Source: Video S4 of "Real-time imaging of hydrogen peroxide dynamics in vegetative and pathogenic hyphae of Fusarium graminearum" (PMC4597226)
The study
The authors express the genetically encoded hydrogen peroxide sensor HyPer-2 in the cytosol of the plant-pathogenic fungus Fusarium graminearum (wild type PH1 background) and follow its signal during stress, growth and infection.

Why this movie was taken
It is one of several time-lapse movies of normal development, here septum (cross-wall) formation in a hypha growing on agar in a flow chamber, with no agent reported as added. Top panel: greyscale image, apparently transmitted light, with the clock. Bottom panel: false-colour image of the same stretch of hypha, apparently the ratio of HyPer-2 fluorescence excited at 488 nm to that at 405 nm; a higher ratio means a more oxidised sensor (more H2O2). No colour key is shown; warm colours presumably mean a higher ratio. Confocal microscopy, one picture about every 30 s; the clock (apparently h:min:s) runs from 00:00:00 to 00:28:02. No scale bar; the tip direction is not marked. The text below is the printed caption.

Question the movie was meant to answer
Does the HyPer-2 ratio change in the hypha while a septum forms and, if so, when and where?

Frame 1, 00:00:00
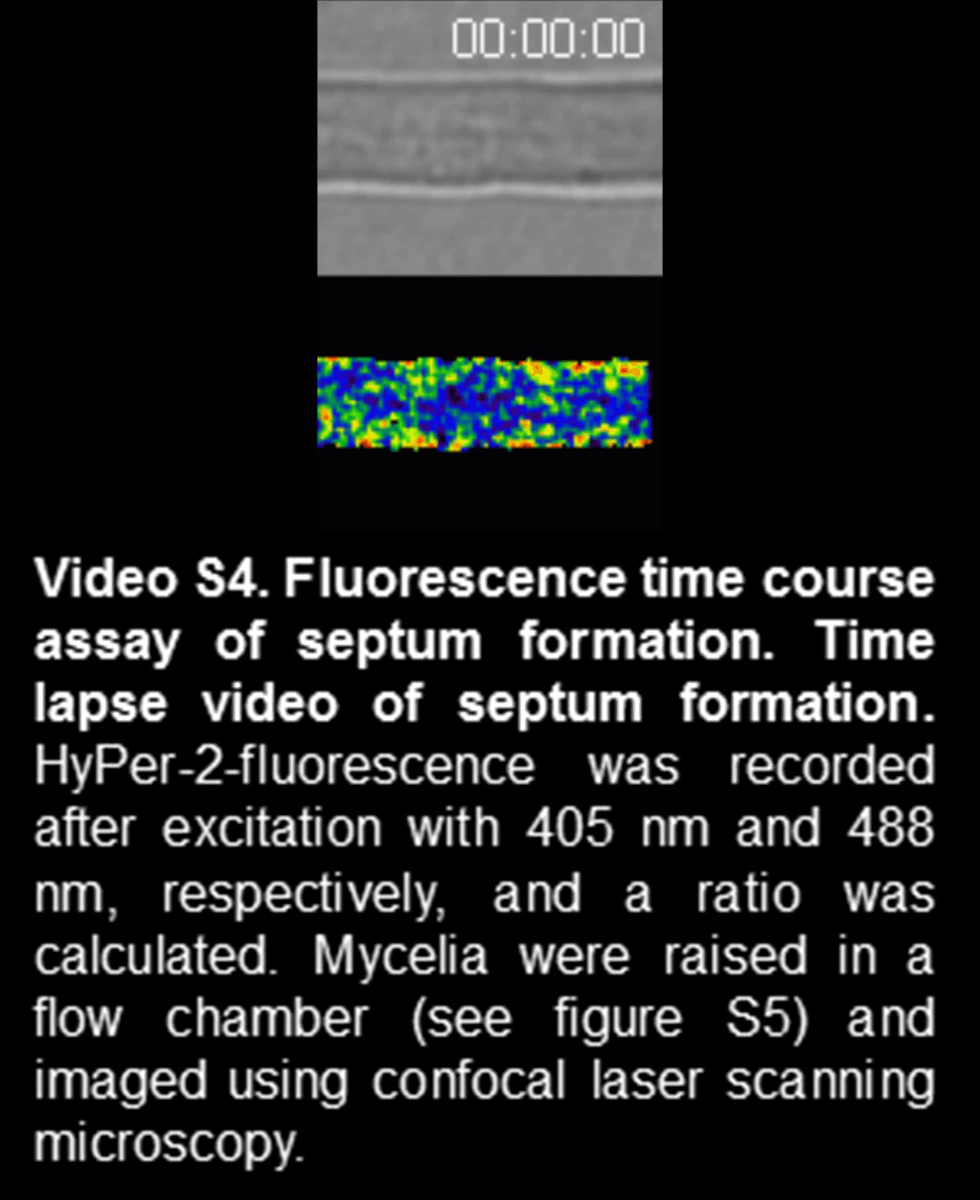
This stretch of *Fusarium graminearum* hypha is still a single open tube of cytoplasm: the two side walls run parallel, and no cross-wall or wall ingrowth interrupts the granular contents between them. Hyphae extend at their tips and are divided behind by septa. In filamentous fungi generally, a formin- and septin-guided actomyosin ring assembles at the cortex and constricts, while vesicles deliver chitin and glucan synthases that build the wall inward. A central pore usually remains, so neighbouring compartments share cytoplasm until it is plugged.

HyPer-2, in the cytosol, joins the peroxide-sensing domain of bacterial OxyR to a circularly permuted YFP. H2O2 drives a disulfide bond between two of its cysteines, raising the 488/405 ratio; reducing systems in the cell reverse this. The ratio also rises with pH, so a change alone would not prove a peroxide change. The experiment asks whether building a septum shifts this balance, perhaps through NADPH oxidases or altered metabolism.

At this baseline the sensor appears mostly reduced, with a low-to-intermediate, mottled ratio and no band or gradient marking a future division site. The scattered high values, some along the side walls, are probably ratio noise where fluorescence is weak rather than local peroxide sources.

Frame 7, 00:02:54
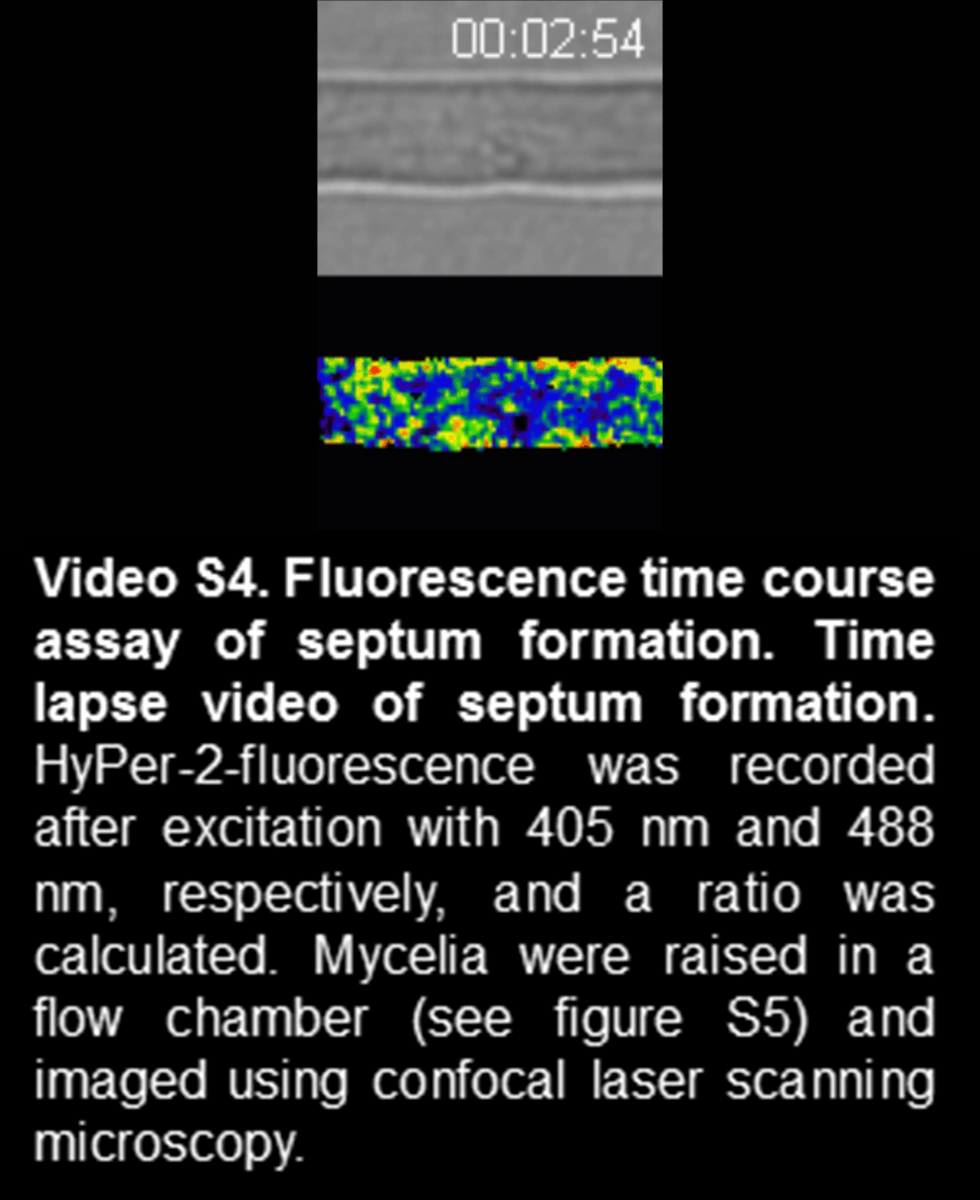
The hypha has not begun a visible cross-wall: the cytoplasm stays continuous between intact side walls. What has changed is inside it. A small cluster of rounded, refractile bodies has become distinct in mid-hypha, just above a slight bend in one side wall. It changes shape over about two and a half minutes yet stays near that spot, so it is probably held there or repeatedly resupplied, rather than drifting past in the streaming cytoplasm. Without a label, small vacuoles or other organelles are the likeliest identity. It could mark the future septum site, but that remains a guess. Actin-ring assembly, which precedes wall ingrowth in other filamentous fungi, would be invisible here.

HyPer-2 shows no sustained oxidation near the cluster; high-ratio patches move between successive images, consistent with noise. A small signal gap now lies close to the cluster, perhaps where an organelle excludes the cytosolic sensor, though similar gaps appear elsewhere.

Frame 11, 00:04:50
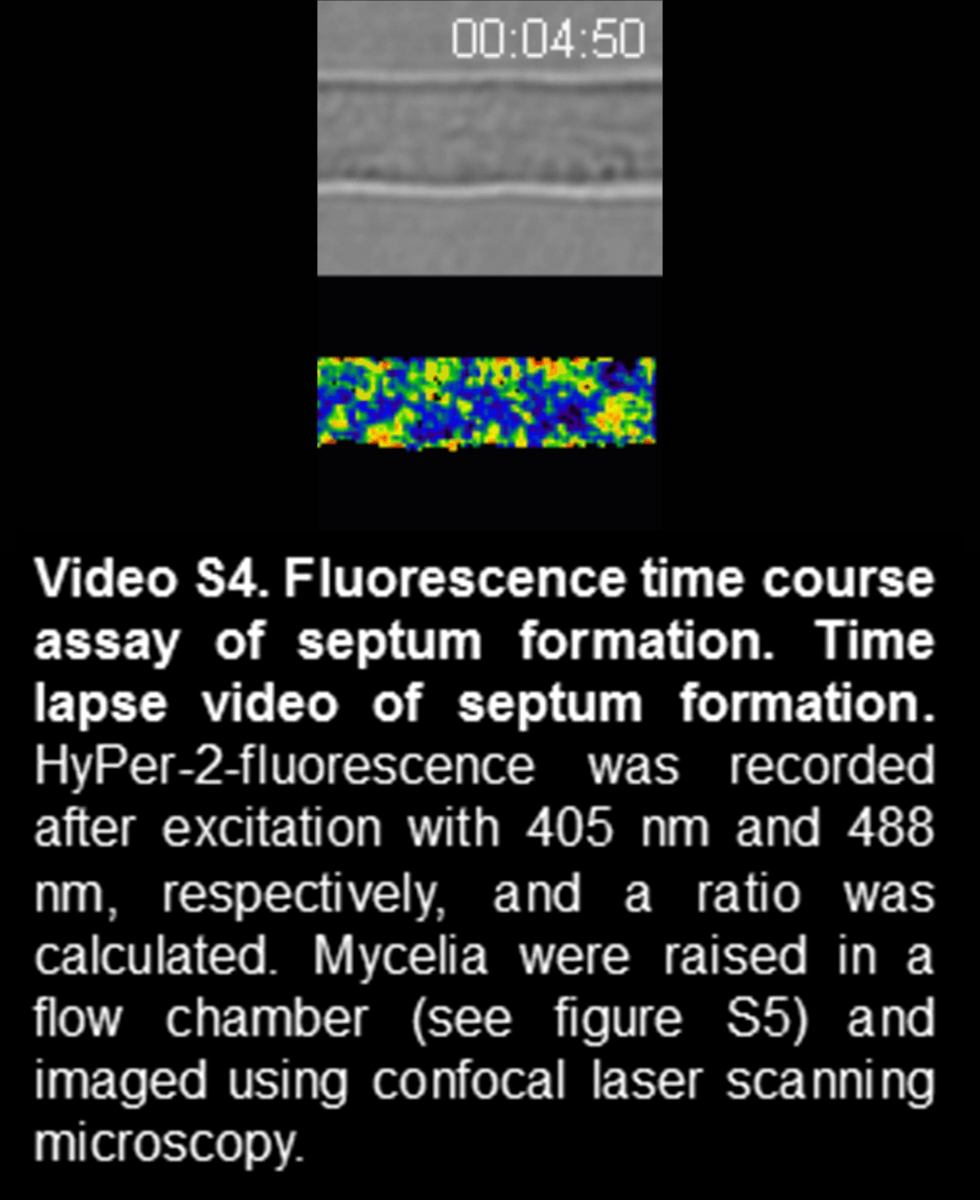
The hypha is still one open compartment, and its organelles are travelling along it, with no wall ingrowth from either side. The refractile cluster has left mid-hypha. A similar body shows up progressively further along, close to the side wall with the bend, and by now sits about one hyphal width away. It covered most of that distance by 00:04:21, then hardly moved. If it is the same cluster, my earlier idea that it was held at a septum site was wrong, although images 30 s apart cannot prove identity. Small vacuoles or other organelles, moved by motors on microtubules or carried by cytoplasmic flow, could travel this way. Other granules now line the same wall, so the cortex there may simply be crowded.

HyPer-2 reports no lasting oxidation. The ratio rose at the end nearest the arriving body at 00:04:21, but most of that had faded 30 s later. The patch there now has appeared only once, and organelles displacing sensor could add noise.

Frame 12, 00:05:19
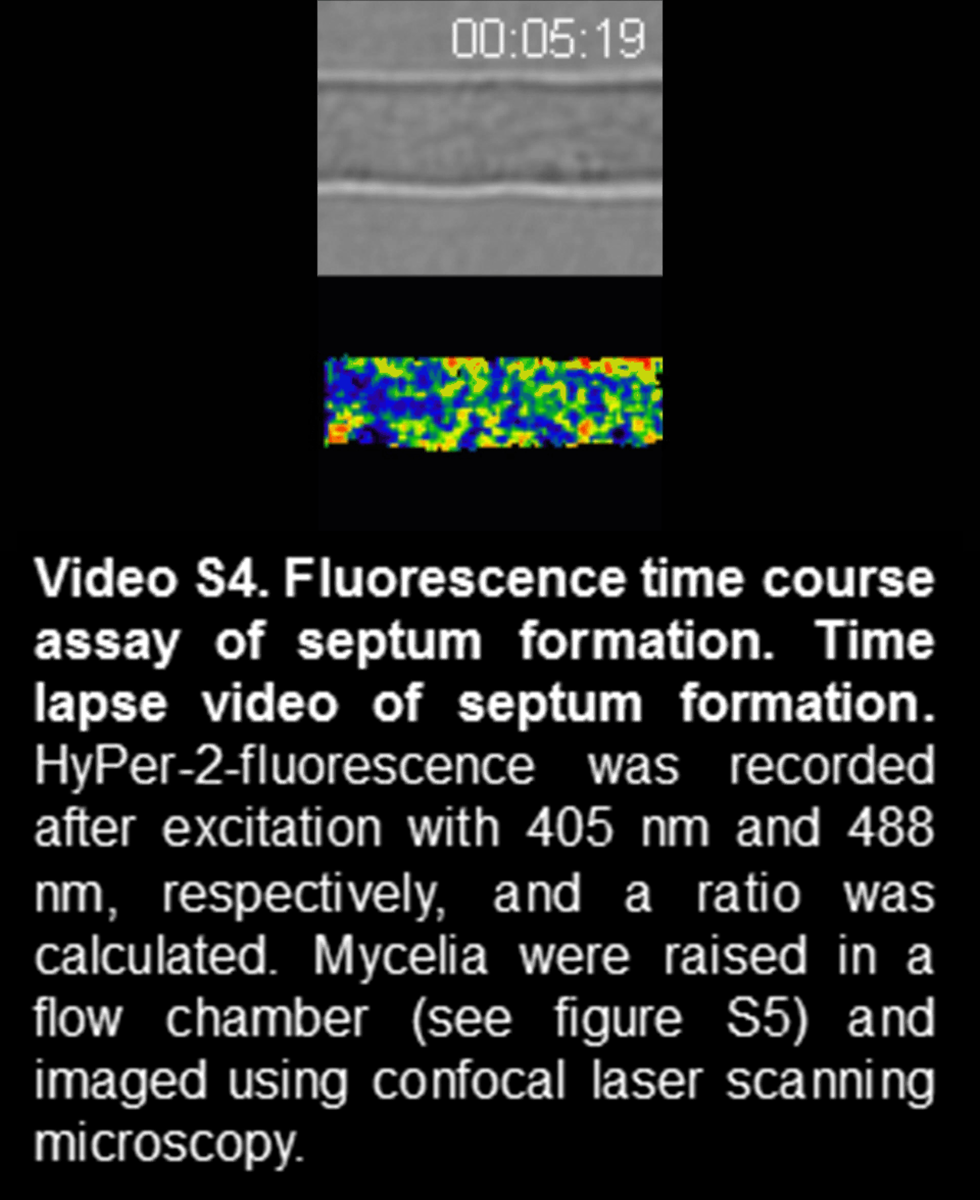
The hypha remains an undivided compartment, with no wall ingrowth from either side, and its organelles keep rearranging. The refractile body beside the wall has lost its crisp outline and now appears as a looser group of small granules, slightly back toward the bend, a shift of roughly a sixth of the hyphal width. If this is the same material, its advance has stopped or briefly reversed. Such back-and-forth motion would fit motor-driven organelles, or a vacuole changing shape or leaving the focal plane, better than steady bulk flow, though one interval cannot separate these. Nothing yet ties it to septum assembly.

The HyPer-2 patch near this body has not persisted, which supports reading it as a fluctuation. High ratios now lie mainly along the opposite wall at that end and in one corner at the other end. They are new and at the margins, where weak fluorescence makes the ratio unreliable, so they do not yet show local oxidation.

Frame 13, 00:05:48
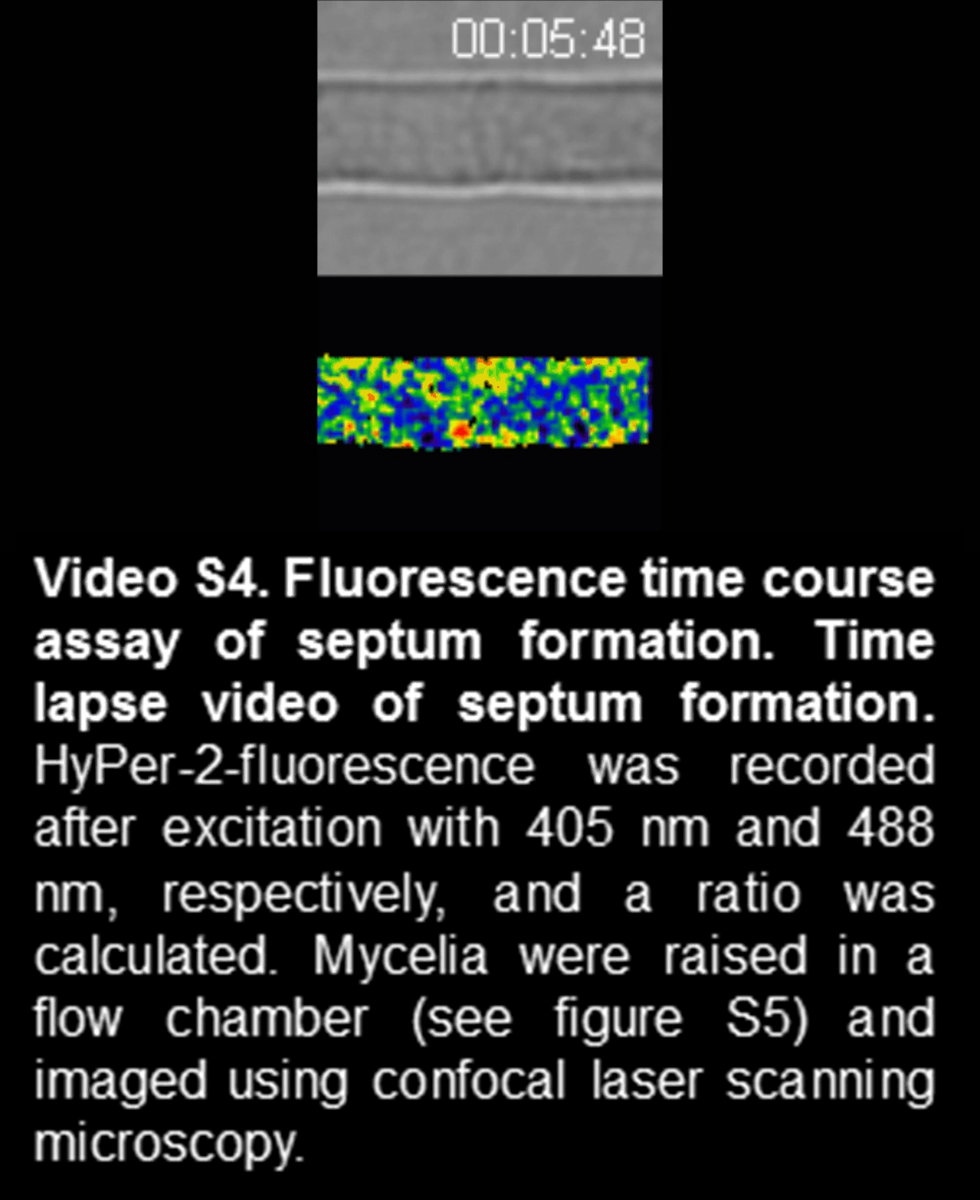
The hypha may be starting to lay down its cross-wall. For the first time, faint transverse striations cross the cytoplasm in mid-hypha, close to the bend in the side wall, with small dark spots where they approach that wall. Aligned granules could look similar, so this is a candidate septum until it persists. If real, it probably reflects new wall growing inward behind a constricting actin ring, which is invisible here.

The granules beside the wall further along have largely dispersed or left focus, so they were probably passing organelles. The candidate lies near where the refractile cluster first sat, so my early guess about that site may yet hold, though the link is unproven.

HyPer-2 shows a compact high-ratio spot near the bend, slightly to one side of the striations, and small signal gaps close to them. Similar spots have vanished within 30 s, and the earlier marginal patches have changed again, so this is not yet evidence of septum-linked oxidation.

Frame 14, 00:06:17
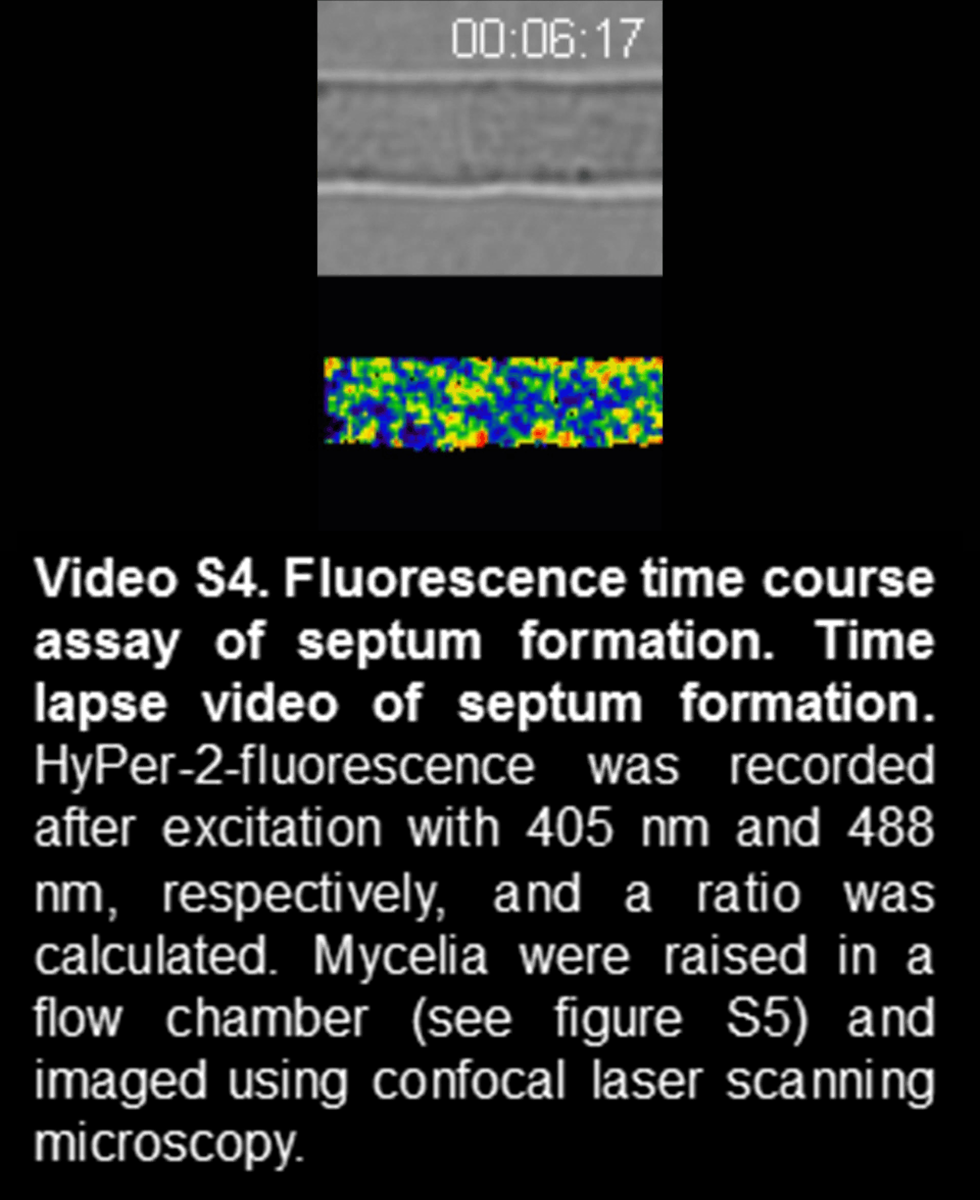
The hypha still looks as if it is starting a cross-wall: a thin transverse line now crosses mid-hypha and is more continuous than the earlier striations. It lies along one edge of the striated zone, while the small dark spots beside the two side walls at this level stay essentially where they were. The structure therefore appears anchored at the cortex rather than sliding, and the line probably marks one face of it. In *Neurospora*, an actin tangle condenses into the ring before membrane grows in, and the early ring can still migrate a few micrometres (PMC4011870), so a position that is already fixed would suit a later stage. No clear inward wedge of wall shows at either side, so the septum remains provisional.

A compact dark granule has reappeared beside the wall further along, consistent with organelles still trafficking there.

HyPer-2 again shows a high-ratio spot near the bend, now at the cell margin, but another lies further along the same wall. The ratio image is also framed slightly differently, so this is weak evidence for persistence, not yet for septum-linked oxidation.

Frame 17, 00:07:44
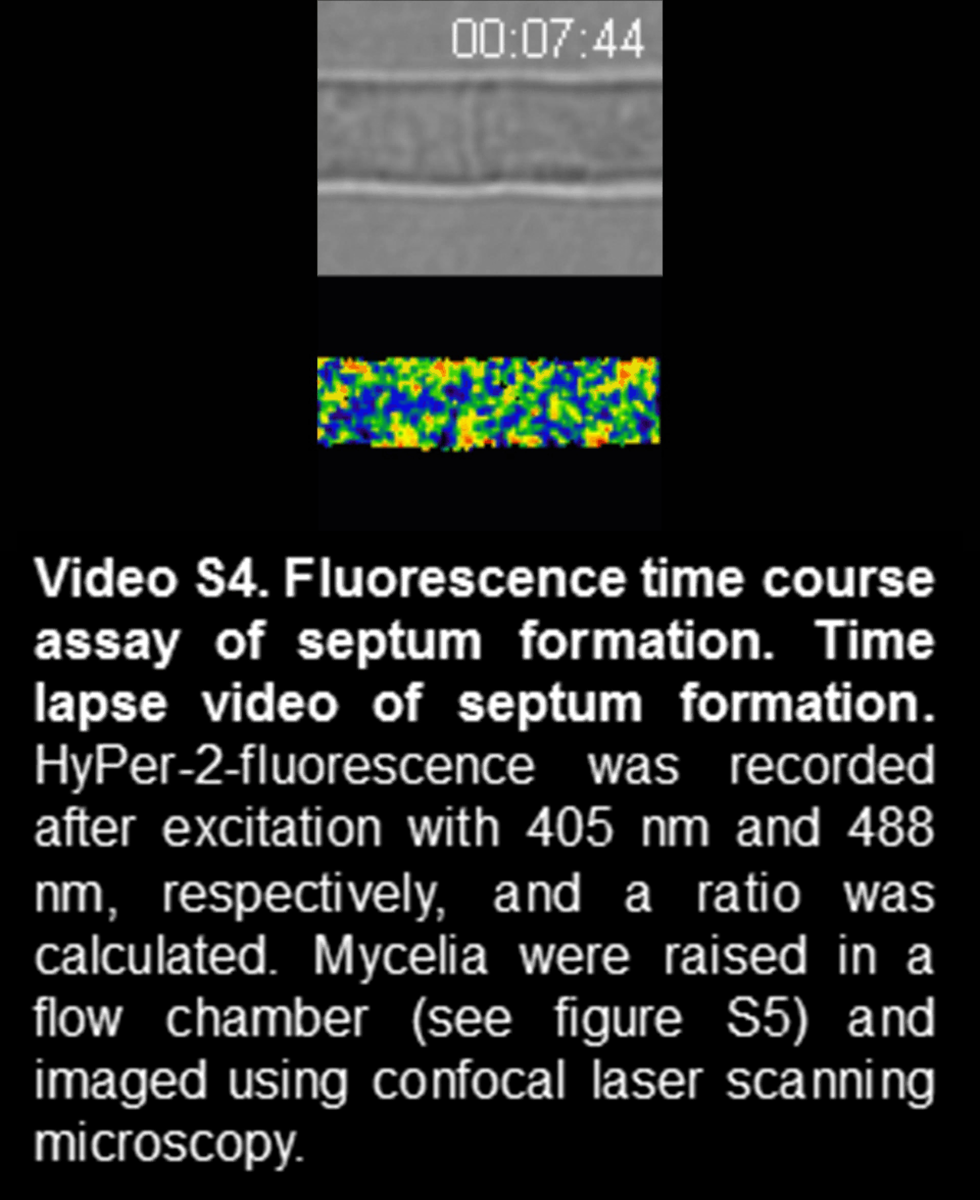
The hypha now very probably is building its septum. The thin transverse line has held essentially the same position through this interval and sharpened into a paired bright and dark line spanning almost from side wall to side wall, as expected for an anchored structure gaining wall material rather than passing granules. The optical contrast probably comes from new chitin- and glucan-rich wall and the membrane around it.

The line does not show that the compartments are separated: a ring seen edge-on can project as a line across the hypha while its centre is still open. That also makes the missing inward wedges, which I counted against a septum, a weaker objection.

Further along, the dark granule stayed beside the wall until 00:07:15, then gave way to a low, elongated patch, so organelles continue to rearrange near the cortex.

HyPer-2 shows no band across the hypha at the septum. Near the bend, however, ratios at the cell margin beside the line have stayed raised in every image from 00:05:48 to 00:07:44, although the patch changes shape. This two-minute patch coincides with the start of assembly at that wall and could be local peroxide or a pH rise. Margins tend to read high everywhere, so the link to the septum is suggestive only.

